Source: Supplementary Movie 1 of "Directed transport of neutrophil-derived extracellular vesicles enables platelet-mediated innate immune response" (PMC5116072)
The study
The authors use mice with bacterial pneumonia, and isolated cells, to study how neutrophils and platelets interact and how the enzyme cyclooxygenase-1 (Cox1) bears on neutrophil behaviour in the lung.

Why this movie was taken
It is the wild-type recording; a companion movie shows Cox1-deficient lung. Mice received E. coli into the trachea. After 4 h they were injected with anti-Gr1-Alexa488 to label neutrophils (green) and anti-PECAM-1 (CD31)-Alexa568 to label endothelial cells (red). Lungs were then removed, filled with low-melting agarose and cut with a vibratome, and the viable slices were imaged ex vivo in PBS. Time-lapse z-stacks came from a spinning disc confocal microscope with a 20x/1.0 objective. The single panel is a 3D rendering inside a white bounding box with a grid. The printed clock, bottom right, runs from 0 to about 59 min; the interval between stacks is not stated. Scale bar, bottom left, appears to read 20 µm.

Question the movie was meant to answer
Do neutrophils move within infected wild-type lung tissue, and if so how, how fast and how far?

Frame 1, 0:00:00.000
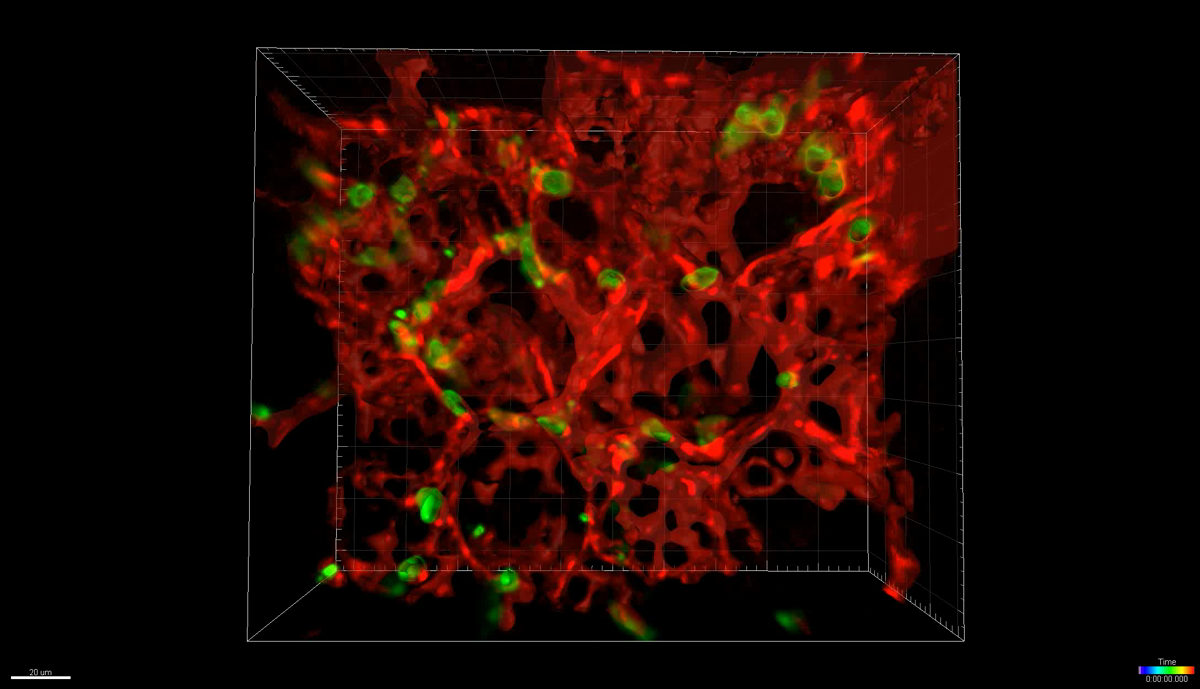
The lung's gas-exchange tissue is filmed here four hours into an E. coli infection. PECAM-1 outlines the endothelium: a dense capillary mesh in the alveolar walls, with broader branching vessels feeding or draining it. The large unlabelled spaces between walls are probably airspaces, now filled with agarose, while the small holes in the mesh are tissue pillars between capillary segments. Lung capillaries are often narrower than a neutrophil, so neutrophils normally deform to pass and many pause there. During infection, bacterial products and chemokines stiffen and activate them, favouring retention, crawling and migration into the airspace.

About thirty Gr1-positive cells, mostly neutrophils though Gr1 antibody can also mark some monocytes, are already spread through this volume. Many lie on or within the septa, and some cluster. Several are rounded, around 10 µm across; others are stretched along a vessel or septum, as expected of cells squeezed in a capillary or crawling, though a single frame cannot separate these. Nor does it settle which cells are inside vessels; injected antibody would preferentially reach those in blood.

The excised slice has no circulation, so sustained displacement of individual cells relative to the endothelium would indicate active migration. This wild-type recording sets the baseline for Cox1-deficient lung.

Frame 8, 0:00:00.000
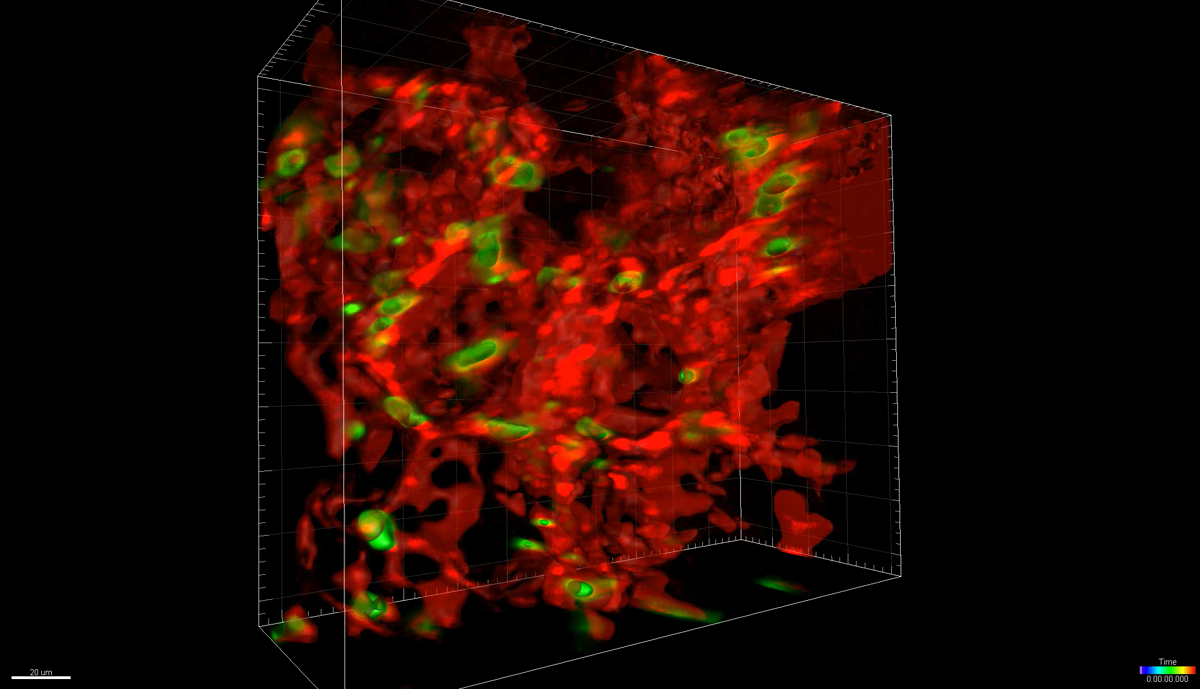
No biological time has passed: the clock stays at zero while the rendered volume is turned, so the neutrophils' apparent shifts relative to one another are parallax, not migration.

The oblique view does show that Gr1-positive cells occupy several depths of the alveolar tissue, next to or among capillary segments. One cell beside the left vessel, compact in the face-on view, grows steadily longer as the view turns until it is the longest signal in the middle of the tissue. Poorer resolution along depth would do this, so it need not be squeezed or crawling. Several cells carry signal as a rim around a dimmer centre, as expected for an antibody bound to Gr1 at the cell surface. Close contact with PECAM-1-positive endothelium fits neutrophils held in capillaries, but cells that have just crossed into the septum or airspace would look similar.

Some cells that looked round face-on now look oval, again weak evidence of shape. These positions are the starting point for judging movement.

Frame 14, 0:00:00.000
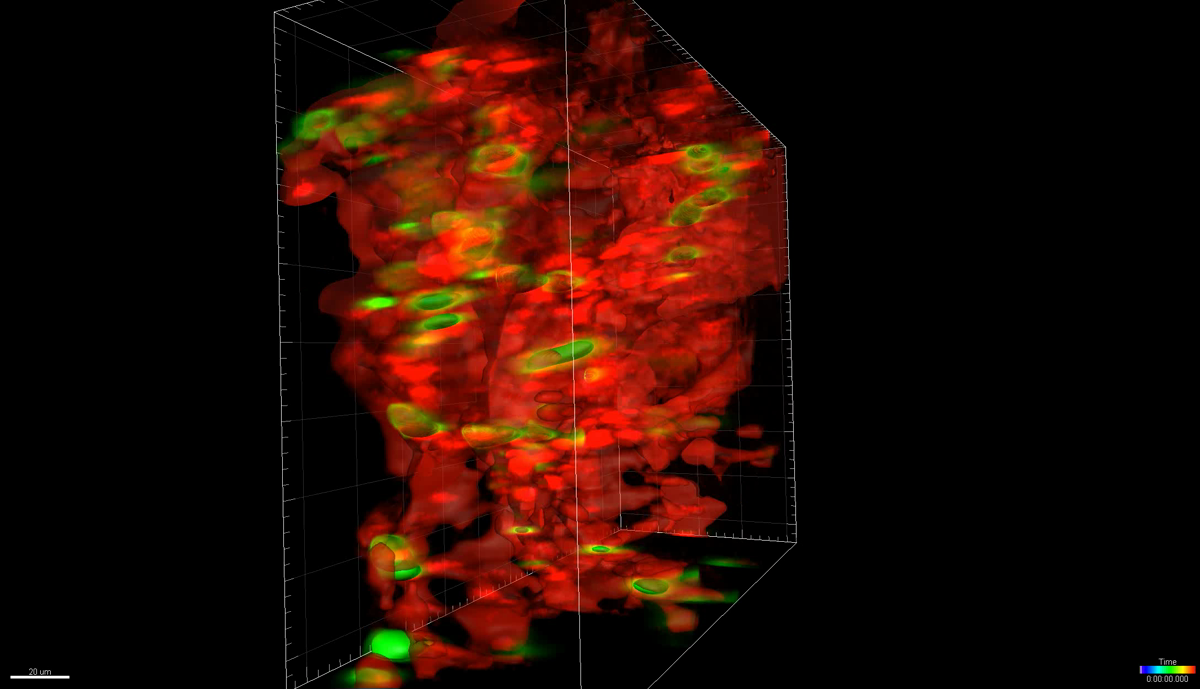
No biological time has passed: the clock still reads zero and the neutrophils keep their arrangement within the capillary bed as the volume turns further toward its side. Nothing here is migration, and the cell near the lower edge that now looks much brighter reflects the viewing angle, not a gain of Gr1.

The side view shows Gr1-positive cells distributed through the depth of the septa, many close to PECAM-1-positive endothelium, as expected if neutrophils are retained throughout the capillary network. The long cell in the middle looks longer still, and many neighbours and endothelial patches are drawn out in the same direction. Depth blur therefore probably exaggerates its length. Whether it is squeezed in a capillary or polarised for crawling must await the time series.

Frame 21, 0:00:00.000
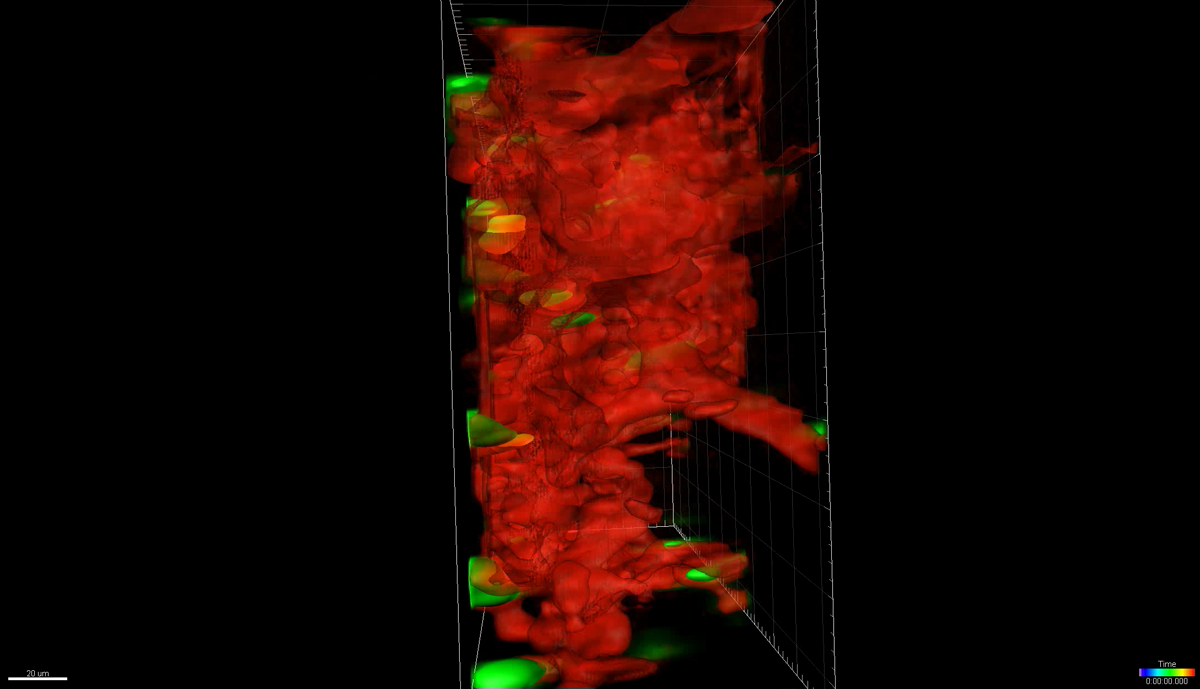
No biological time has passed: the clock is still at zero, and the neutrophils have not left. The volume has turned nearly edge-on, and the PECAM-1 signal now renders as an almost opaque surface that hides most Gr1-positive cells, so their apparent loss is not emigration or loss of Gr1.

The endothelium forms a continuous, lumpy network through the depth of the slice, with a vessel-like branch reaching the far face and a Gr1-positive cell at its tip. Neutrophils hidden by this surface could be inside capillaries, but cells simply behind a septum would vanish too, so this does not prove they are intravascular.

Several cells still visible lie along one face of the volume and look flat-sided, probably because the imaged depth ends there and cuts them off; their shape says nothing about spreading or polarity. The long central cell is now mostly obscured, leaving its state unresolved.

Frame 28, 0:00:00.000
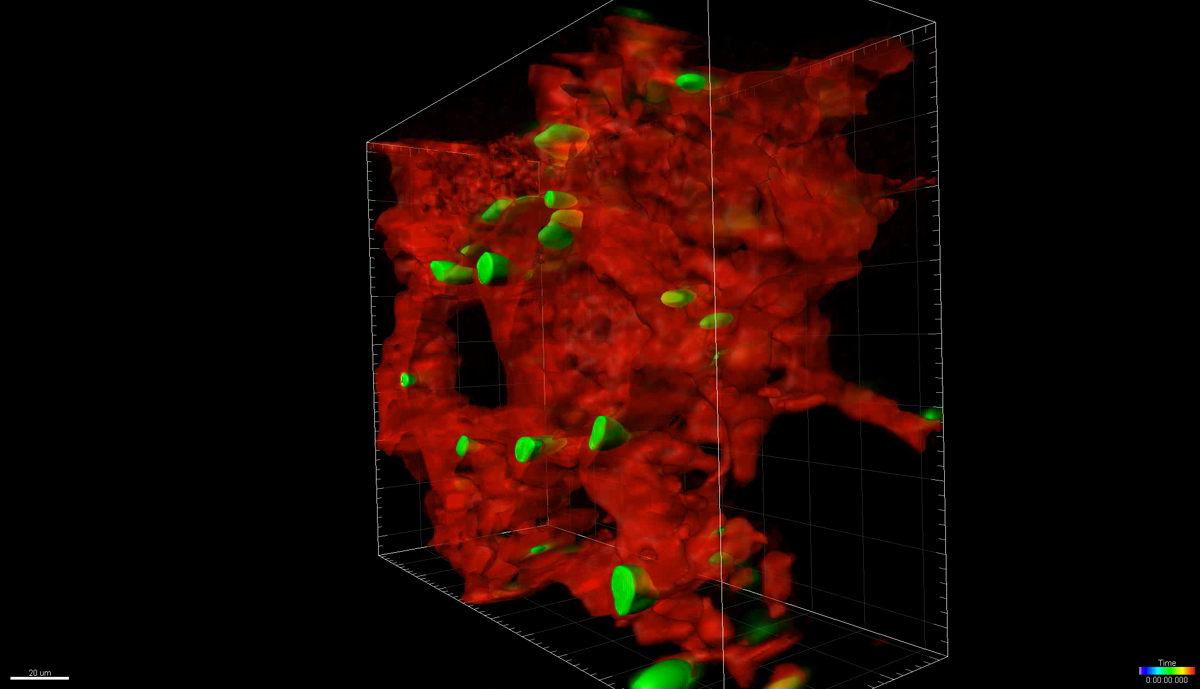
No biological time has passed: the clock still reads zero, and the neutrophils hidden in the edge-on view reappear as the volume turns past it to show its rear face, so their absence was occlusion, as suspected.

An airspace now opens between septa, and Gr1-positive cells lie around it: a cluster in the tissue above and the nearer members of a row of three on the septum below, the third lying farther along toward the neighbouring tissue. This places them in or on the alveolar walls rather than free in the middle of that airspace, though cells that had already emigrated could have been lost or displaced when the lung was filled with agarose.

Several of these cells end in flat, bright faces at the volume boundary and taper inward, which supports truncation by the imaged depth; the taper is not a crawling cell's tail. The cell at the tip of the vessel-like branch stays there through the turn, so that contact is probably real rather than a chance overlap. Whether it is inside the vessel remains open.

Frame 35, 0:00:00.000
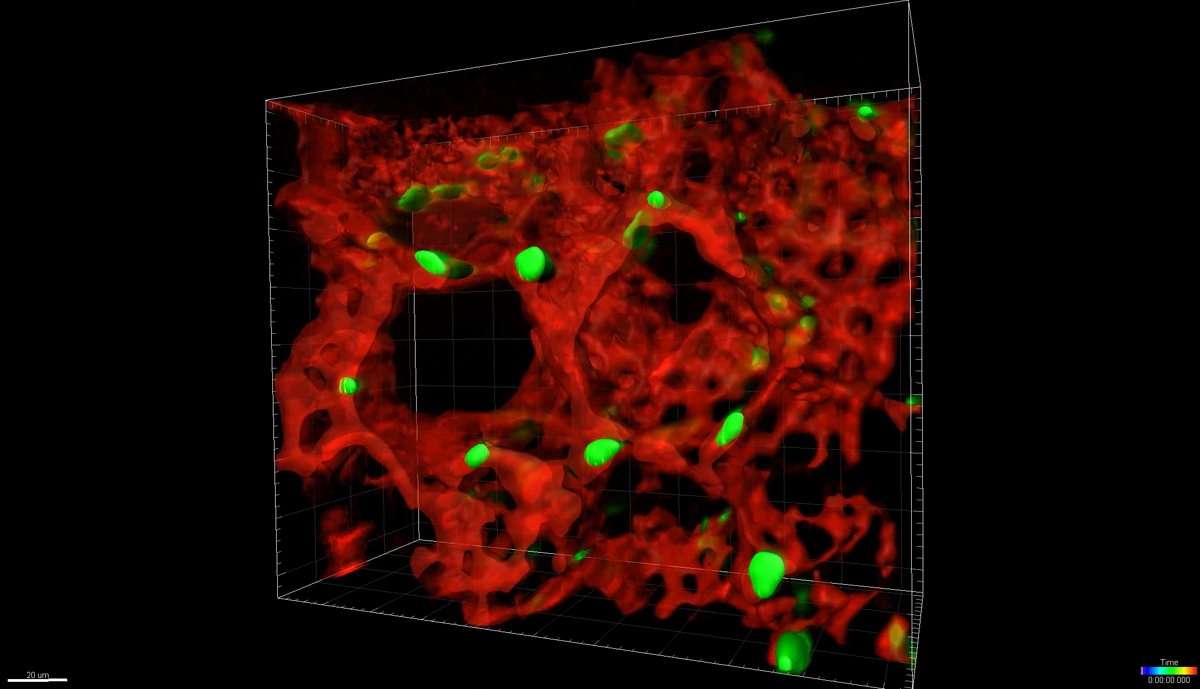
No biological time has passed: the clock is still at zero, and the neutrophils keep their places on the endothelium as the volume turns on toward a face-on view of its rear. The same cells and septa are now seen from behind, in mirror image of the opening view.

This angle shows the alveolar architecture they occupy. One airspace, roughly 40 µm across and so about the size of a mouse alveolus, is open and free of Gr1-positive cells. Beside it a second is backed by a cup-shaped capillary sheet, its mesh broken by tissue pillars. Gr1-positive cells sit on the septa around both, the third cell of the lower row bordering the second.

Several dimmer cells beside the second airspace are seen through PECAM-1 signal. They could be inside capillaries or simply behind them. Septal retention before emigration would fit four hours of infection, but cells lost from the airspaces during preparation remain an alternative. Motility is still untested.

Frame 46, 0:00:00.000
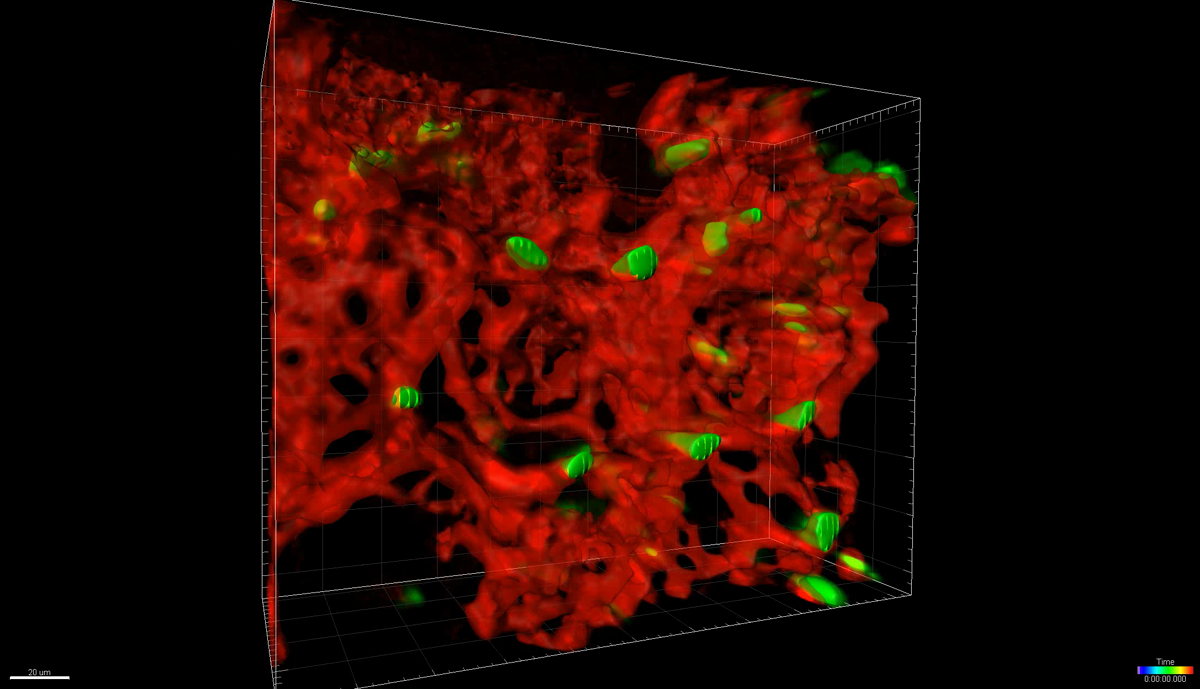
No biological time has passed: the clock is still at zero, and the neutrophils keep their positions while the volume turns through a face-on view of its rear and beyond. The open airspace has not closed. Its side wall has come into view as another pillar-pierced capillary sheet, so this alveolus too is lined by a nearly continuous endothelial mesh, the surface across which neutrophils would have to emigrate.

The small Gr1-positive cell on the septum beside this airspace stays at a junction between capillary segments through the whole turn, so its contact with endothelium is probably real. That fits a neutrophil lodged in or on a capillary, without showing which.

A dim Gr1-positive cell low in the volume now appears apart from any visible endothelium. It could be in an airspace, or beside a capillary whose PECAM-1 signal is too weak to render at that depth. The ridges now crossing several cells probably come from the optical sectioning, not from membrane ruffling.

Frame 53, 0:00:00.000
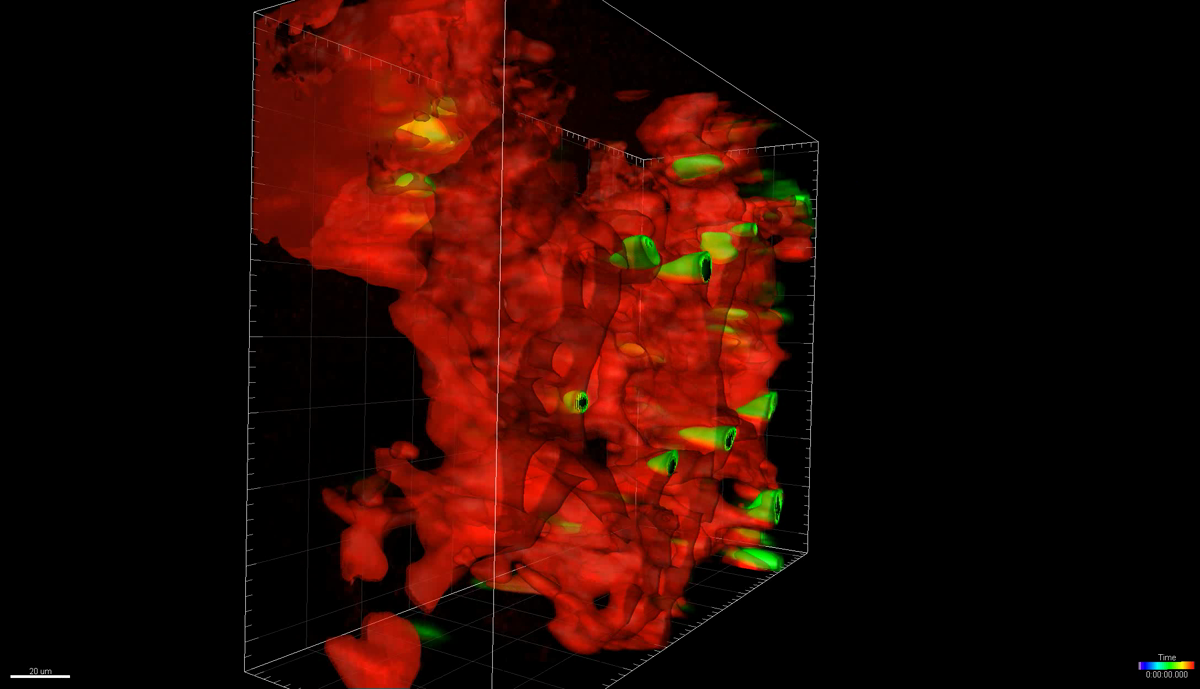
No biological time has passed: the clock remains at zero, and the neutrophils keep their arrangement on the endothelium as the volume turns toward its other side. The airspaces and pillar holes have closed only because the capillary mesh is now seen obliquely.

Several Gr1-positive cells turn their truncated ends toward us and show a bright rim around a dark centre, most clearly the small cell at the capillary junction. This supports antibody bound at the neutrophil surface rather than filling the cytoplasm, although the rendering may deepen the hollow. That cell stays with the same capillary segments, strengthening the case for real contact, but no vessel wall can be traced around it, so its compartment remains unknown.

The smooth PECAM-1 face at the upper side is probably tissue cut by the edge of the imaged field, not a large vessel wall. The dim low cell now approaches an endothelial fragment only in projection, so whether it lies in an airspace is still unresolved.

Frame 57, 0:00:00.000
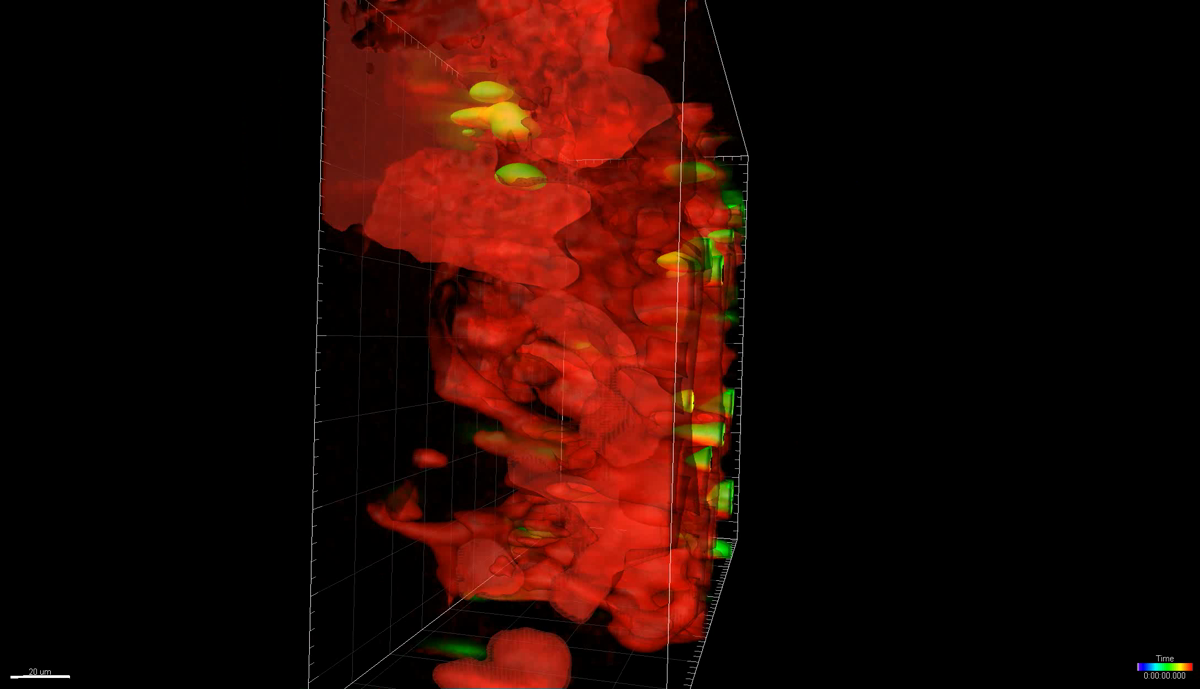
No biological time has passed: the clock is still at zero, and the neutrophils keep their places while the volume turns almost edge-on from the other side. This view adds depth information. The small Gr1-positive cell at the capillary junction now lies in the same thin layer as those capillary segments, so it touches endothelium in depth as well as face-on. That still does not show whether it is inside the lumen.

Most bright Gr1-positive cells line one face of the volume, and those deeper in the tissue are mostly fainter and drawn out. Antibody signal probably weakens and blurs with depth, so my earlier suggestion that neutrophils are retained throughout the capillary network is less secure. One exception is a compact group at the upper side, visible through or just beside the PECAM-1 face cut by the field edge. These cells could be clustered in a septum or vessel, but overlap in projection does not prove that they share a compartment.

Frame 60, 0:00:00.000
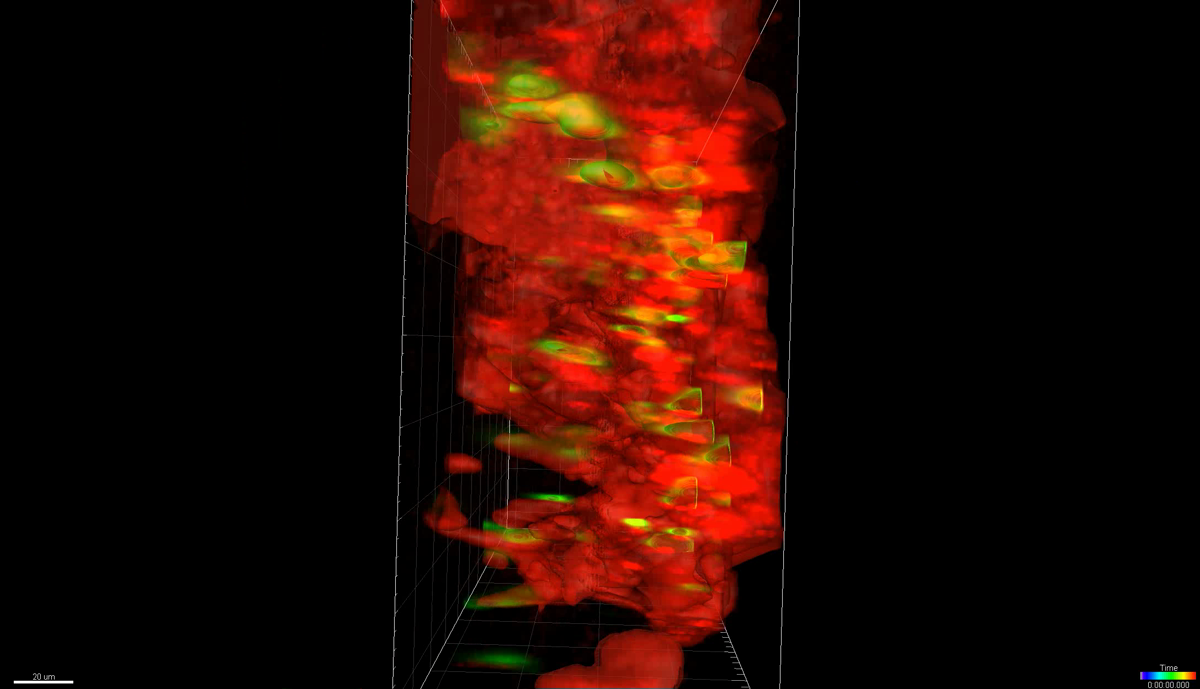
No biological time has passed: the clock is still at zero, so the many Gr1-positive cells that suddenly show among the endothelium have not been recruited there. The volume has turned just past edge-on, where the rendered PECAM-1 surface abruptly becomes more see-through and uncovers cells that were already inside.

These neutrophils are interspersed with PECAM-1-positive capillaries from the near-complete row of truncated cells at one face to well into the tissue, including a clear ring-shaped cell at mid-depth. My last note put too much weight on weak deep signal: occlusion by endothelium also hid these cells, so retention through much of the capillary bed is plausible again.

Truncated and intact cells alike show Gr1 at their rims, supporting surface labelling. Nearly all are drawn out along the depth axis, as is the endothelium, so blur still hides true shape and could mix signal from adjacent compartments. Overlap with PECAM-1 here cannot place them inside capillaries.

